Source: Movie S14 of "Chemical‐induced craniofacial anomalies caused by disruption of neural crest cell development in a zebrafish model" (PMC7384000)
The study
The authors expose wild-type zebrafish embryos (RIKEN WT) to 12 chemicals known to be teratogens in mammals and examine the head skeleton, eyes, otic vesicles, heart and expression of neural crest genes.

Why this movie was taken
It is one of a set of heartbeat movies, one per treatment, used to examine heart morphology and movement at 72 hours post fertilization (hpf). This embryo was treated with thalidomide (THA; 400 µM is the stated exposure concentration, DMSO the solvent). Embryos were dechorionated, exposed from 4 hpf, and the medium was replaced daily. It is a single-panel, bright-field view of a living embryo with no fluorescent marker; colours are not reporters. For the control movie the paper states embedding in 3% methylcellulose and recording under a stereomicroscope; the same is presumed here. The zebrafish heart has one atrium and one ventricle. Heart rate was counted in a 10-second window. No clock or scale bar is visible in the first and last frames; frame rate and scale are not stated, and many frames are duplicates.

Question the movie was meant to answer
What are the shape, size and beating of the heart in an embryo exposed to thalidomide, and do they differ from controls?

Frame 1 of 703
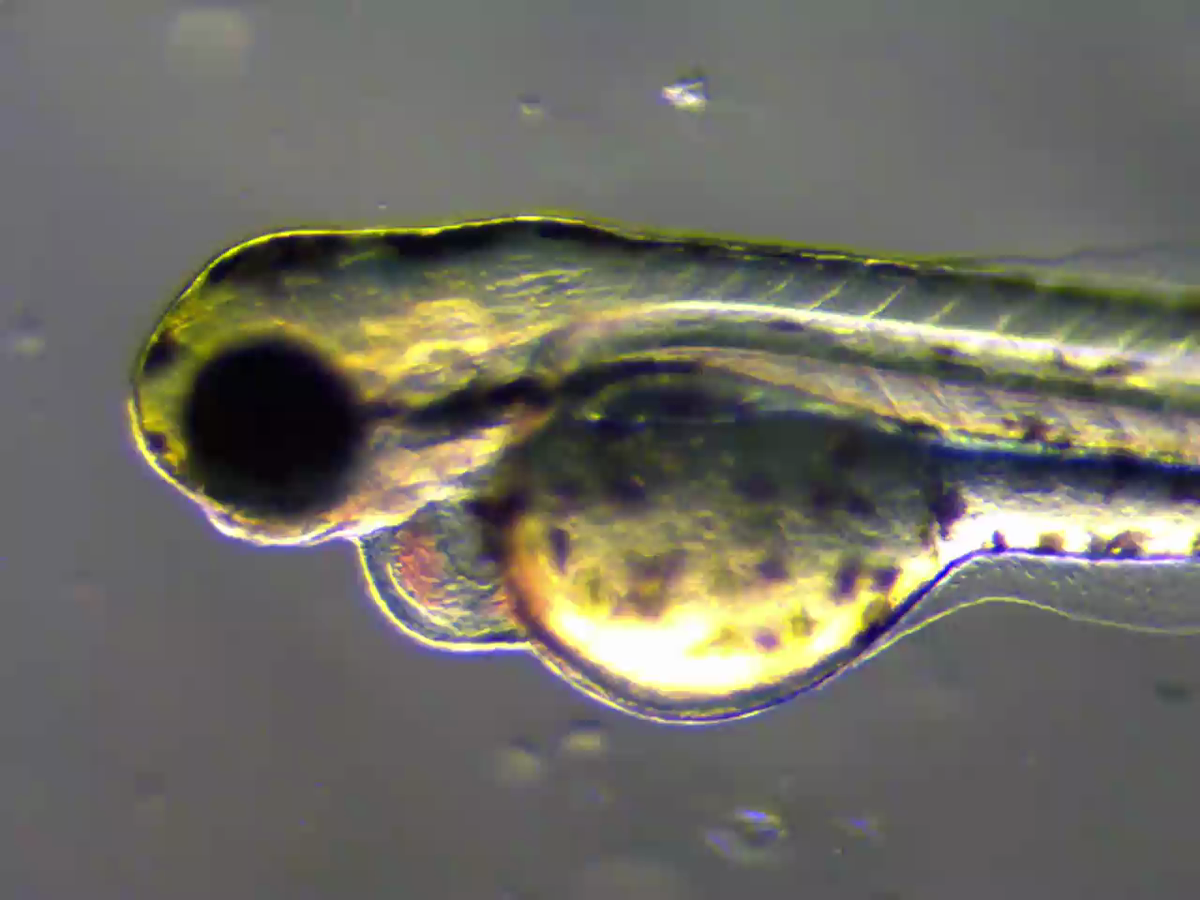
The embryonic heart at 72 hpf is a looped two-chambered pump suspended in the pericardial cavity, between the lower jaw and the yolk. Normally, blood returning over the yolk enters the atrium, passes through the atrioventricular canal into the ventricle, and leaves through the outflow tract toward the pharyngeal arches. Pacemaker cells at the venous pole start each beat, and a delay at the canal lets the atrium empty before the ventricle contracts. Thalidomide is known to bind cereblon and redirect its ubiquitin ligase. Because exposure began at 4 hpf, the drug was present throughout heart specification, tube formation and looping, so this movie tests both the shape and the beat of the result.

This heart contains blood: haemoglobin in pooled erythrocytes tints its anterior part, probably the ventricle, and a smaller patch lies against the yolk, probably nearer the inflow. A clear space separates the heart wall from the pericardial wall, and the sac bulges two to three times as far as in the study's untreated and vehicle controls, so pericardial oedema is likely. The lower jaw stops beneath the eye, whereas in those controls it reaches the front of the eye. The eye is about a fifth to a quarter narrower at similar somite spacing, and the yolk is rounder and deeper, so the head and heart may be malformed, delayed or both. The chamber boundary is indistinct, and one frame cannot reveal rhythm or contractility.

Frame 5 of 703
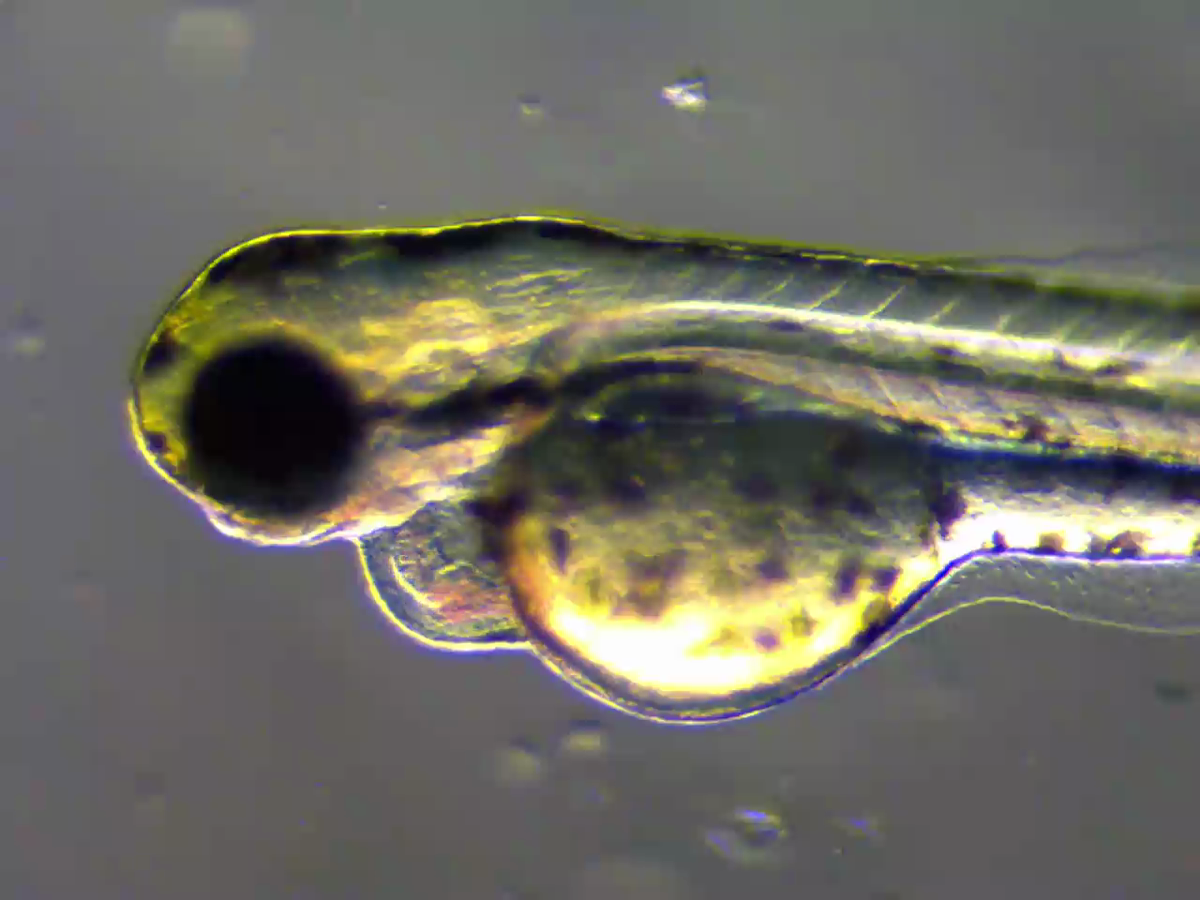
The heart is beating, and its two chambers work in opposition: the anterior chamber, probably the ventricle, empties while the chamber against the yolk, probably the atrium, fills. The haemoglobin tint fades from the anterior chamber and builds up along the ventral floor of the heart next to the yolk, with both regions holding blood partway through the change. This fits ventricular contraction driving erythrocytes into the outflow tract as the relaxing atrium takes in venous blood from the yolk. Such alternation would require the myocardium to contract and the chambers to activate in sequence, so thalidomide has not abolished pumping in this embryo.

Some blood could instead be leaking backward through the atrioventricular canal, since valve leaflets are still maturing at this age; individual cells cannot be followed well enough to exclude that. The pericardial outline stays almost unchanged, so blood is shifting within a sac of roughly constant volume. A full cycle is needed before judging rhythm or rate.

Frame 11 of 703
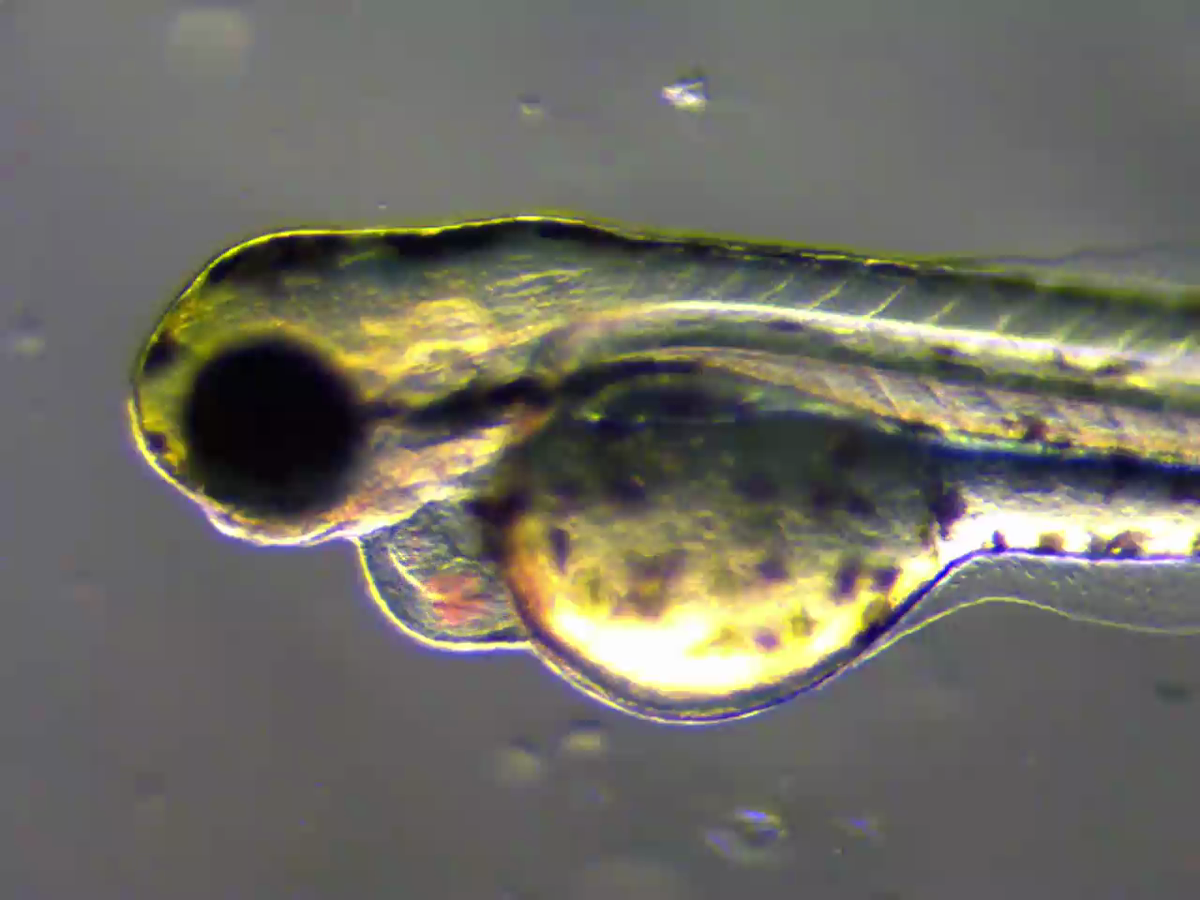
The atrium appears to pass from filling to the start of emptying, while the ventricle stays pale and probably contracted. The haemoglobin tint along the heart floor first strengthens while still reaching the yolk, as expected if venous blood is still arriving. The erythrocytes then gather into a denser, more compact patch farther from the yolk, toward the middle of the heart, and the inflow side pales. An atrial contraction wave starting at the venous pole would move blood this way, toward the atrioventricular canal. Late inflow collecting in a stretched atrium could look similar, because the canal itself cannot be made out.

The anterior chamber has not visibly refilled, so no strong backflow or ventricular filling is evident yet. In normal hearts, slow conduction at the canal gives this order, atrium before ventricle. Blood entering the anterior chamber next would support that sequence here; rate and regularity still need several beats.

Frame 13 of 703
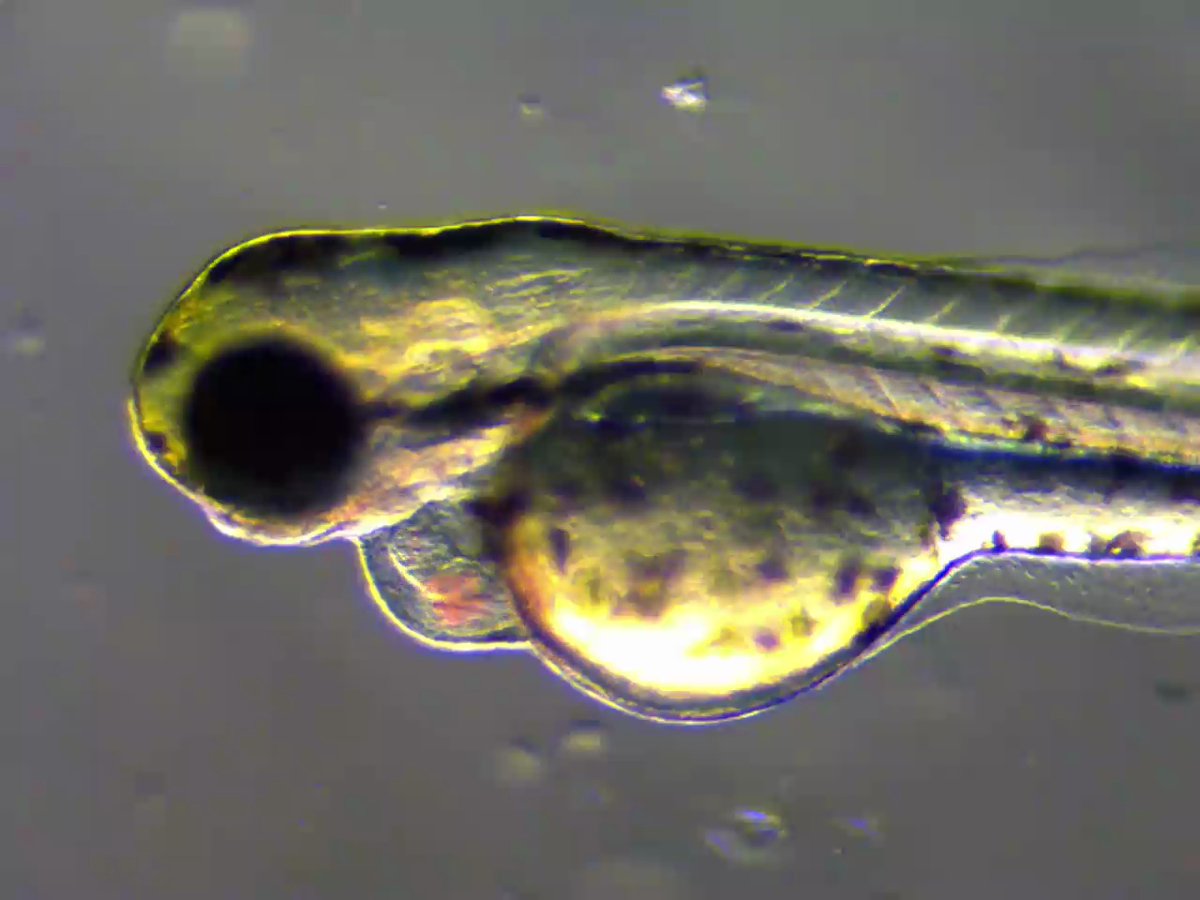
The heart shows no visible change over this interval: the erythrocytes stay in the same compact patch at mid-heart, the anterior chamber, probably the ventricle, remains pale, and the heart wall and pericardial outline hold their positions. Because the movie contains many duplicated frames, this stillness is probably a repeated image and cannot be read as a conduction pause, a block at the atrioventricular canal or an arrested beat. The expected next step, blood crossing into the anterior chamber, has therefore been neither confirmed nor contradicted, and the atrium-before-ventricle sequence remains provisional. The same duplication means beat timing should not be judged from frame counts over so short a stretch.

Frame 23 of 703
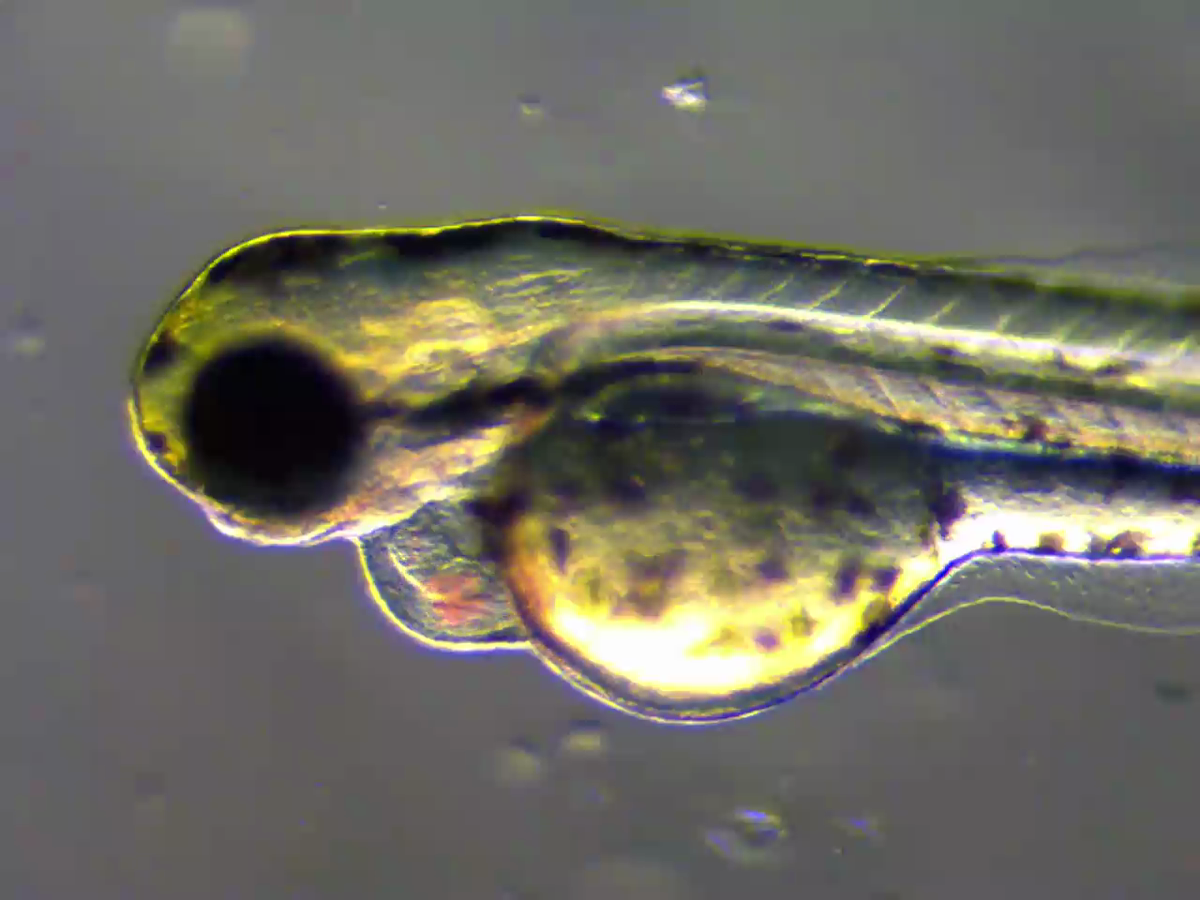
The heart again shows no visible change. The erythrocytes form the same compact patch at mid-heart, down to its internal streaks, and the presumed ventricle is still pale. A heart one whole beat later could return to this phase, but it would probably hold a different arrangement of blood cells, because each stroke mixes and replaces them. The identical pattern therefore fits a repeated image better than a completed cycle.

A true pause, such as a block at the atrioventricular canal, would also leave the blood pooled before the ventricle, but it should not freeze the rest of the animal at once. Here the tissue beneath the notochord, where the earlier moving frames show change that probably comes from blood flow, becomes still together with the heart. That makes a frozen recording much the likelier cause, and thalidomide should not be credited with an arrhythmia on this basis. Ventricular filling remains unseen, so the atrium-before-ventricle order is still provisional.

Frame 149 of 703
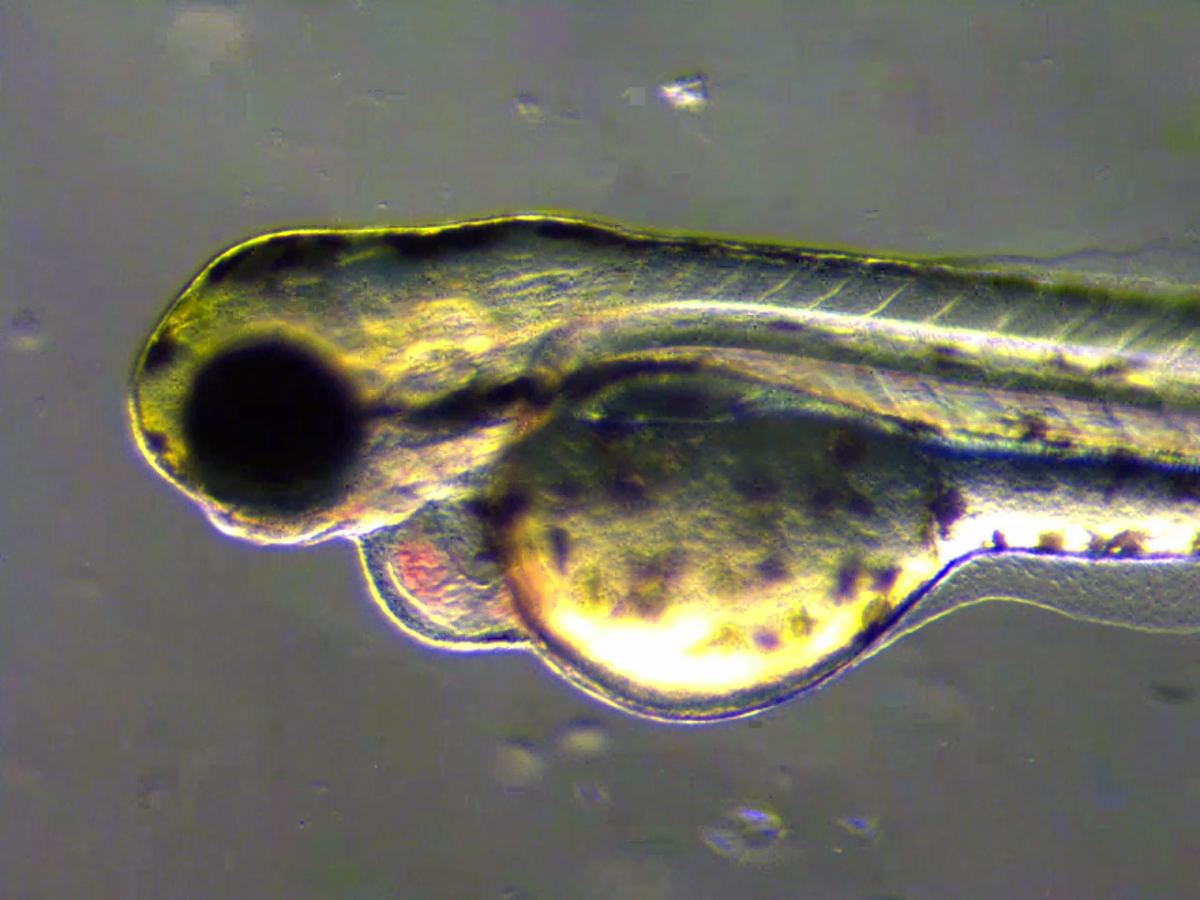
The heart now completes the step that was missing: the atrium empties into the ventricle, first as the hold ends near frame 27 and then seven times in all by frame 147. Each time erythrocytes collect against the yolk, gather at mid-heart and fill the anterior chamber, whose tint later fades as the yolk-side chamber refills. This order supports atrium-before-ventricle activation, so pacemaker drive and conduction across the canal persist despite thalidomide. The fillings come every 18 to 22 frames, and the mid-heart phase never again lasts as long as the earlier hold. A conduction block during that hold therefore becomes less likely still.

The blood follows a shallow arc, forward along the floor and up toward the jaw, as if the chambers lay nearly end to end. In the study's control embryos, viewed from the same side, blood descends in front of the yolk and then appears in a compact chamber lying below the inflow, so looping is probably incomplete here. Looped chambers at 72 hpf and a linear arrangement with pericardial oedema after a chemical insult are also known from other work (PMC3197495). The pericardial sac is not visibly larger, giving no sign of worsening oedema. Backflow during ventricular emptying remains possible, and rate is undetermined without the frame interval.

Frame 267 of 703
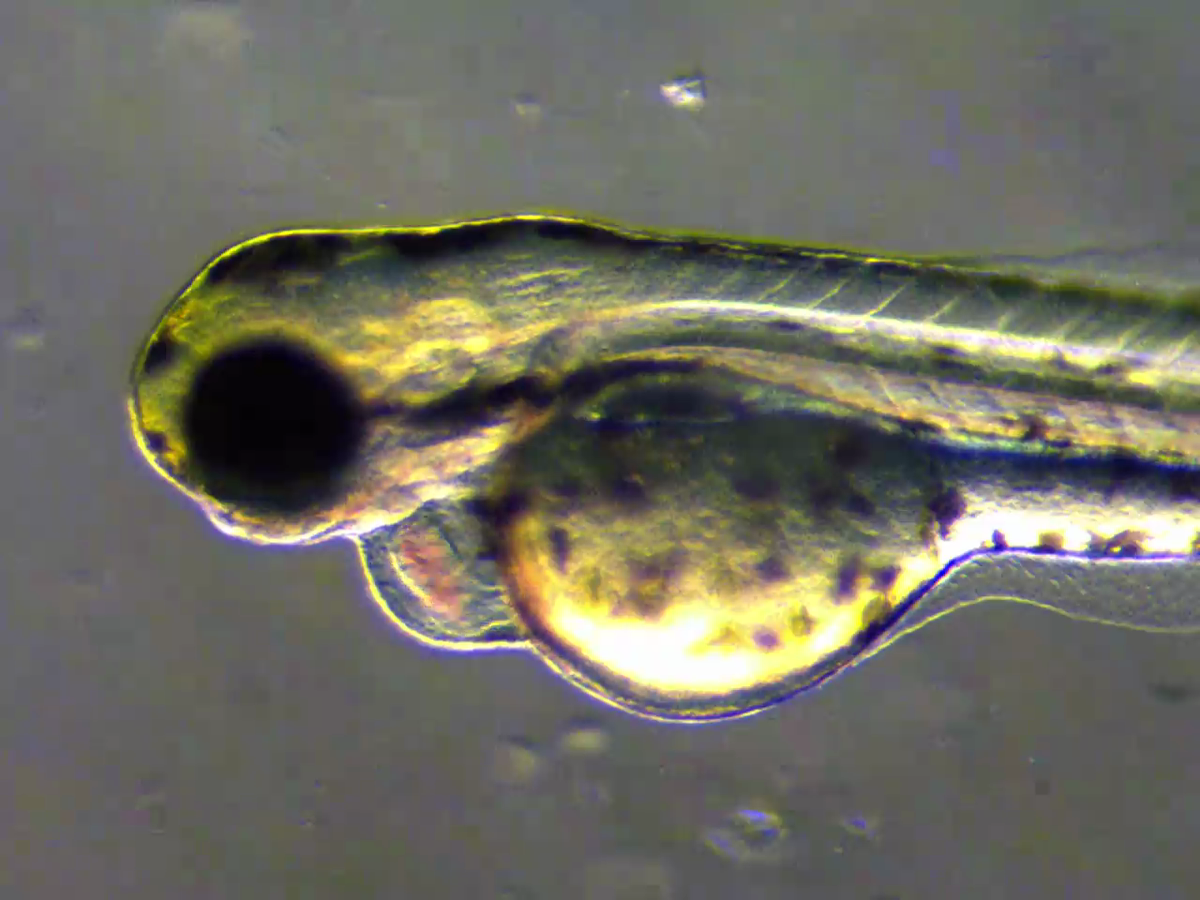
The heart is still pumping in the same order six beats later, which strengthens the case for a stable atrium-to-ventricle sequence under thalidomide. In the latest cycle the filled ventricle pales while erythrocytes return beside the yolk. The atrium then loads, its blood gathers at mid-heart, and a continuous band of cells sweeps toward the jaw to refill the ventricle. That sweep is quicker than atrial loading, as expected if active atrial contraction delivers the blood after slower venous filling.

As the ventricle fills, the inflow side clears and a pale gap opens between the blood and the yolk, so the atrium probably shortens strongly. The ventricle also pales almost completely, arguing against gross pump failure, though mild backflow remains possible. The end-to-end path and the pericardial bulge are unchanged, so any incomplete looping or oedema is a standing feature rather than one worsening during recording. The six fillings are 18 to 22 frames apart with none missing, so the rhythm is unbroken over this stretch; the true rate still depends on the frame interval.

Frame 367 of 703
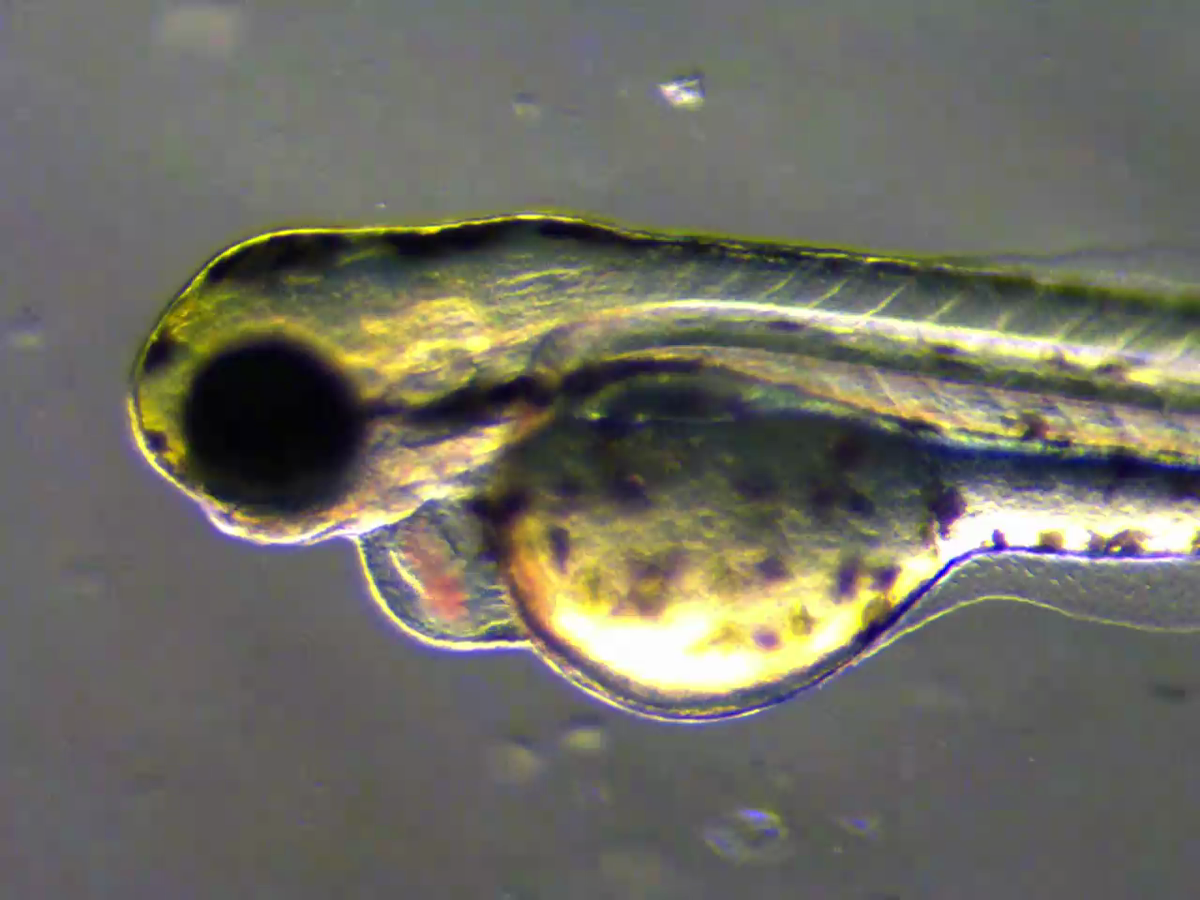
The heart keeps the same coordinated beat about a hundred frames later, with no visible decline in filling or emptying, so this thalidomide-exposed myocardium is sustaining its work over the recording. This cycle also shows the chambers overlapping: erythrocytes begin returning beside the yolk while the ventricle is still tinted, and build up there as the ventricle pales. The atrium is therefore probably relaxing and refilling during ventricular contraction, as in normal hearts. Some backflow could add to that early atrial blood, but its position at the yolk side favours venous return.

The loaded atrium then sends a band of cells forward again, restoring the phase seen one beat earlier. The ventricle fills five times in this interval, about 20 frames apart, so every atrial wave crosses to the ventricle and no beat is dropped. Whether that pace is slow cannot be told without the frame interval. The pericardial bulge and elongated blood path are unchanged, so the suspected defects remain structural.

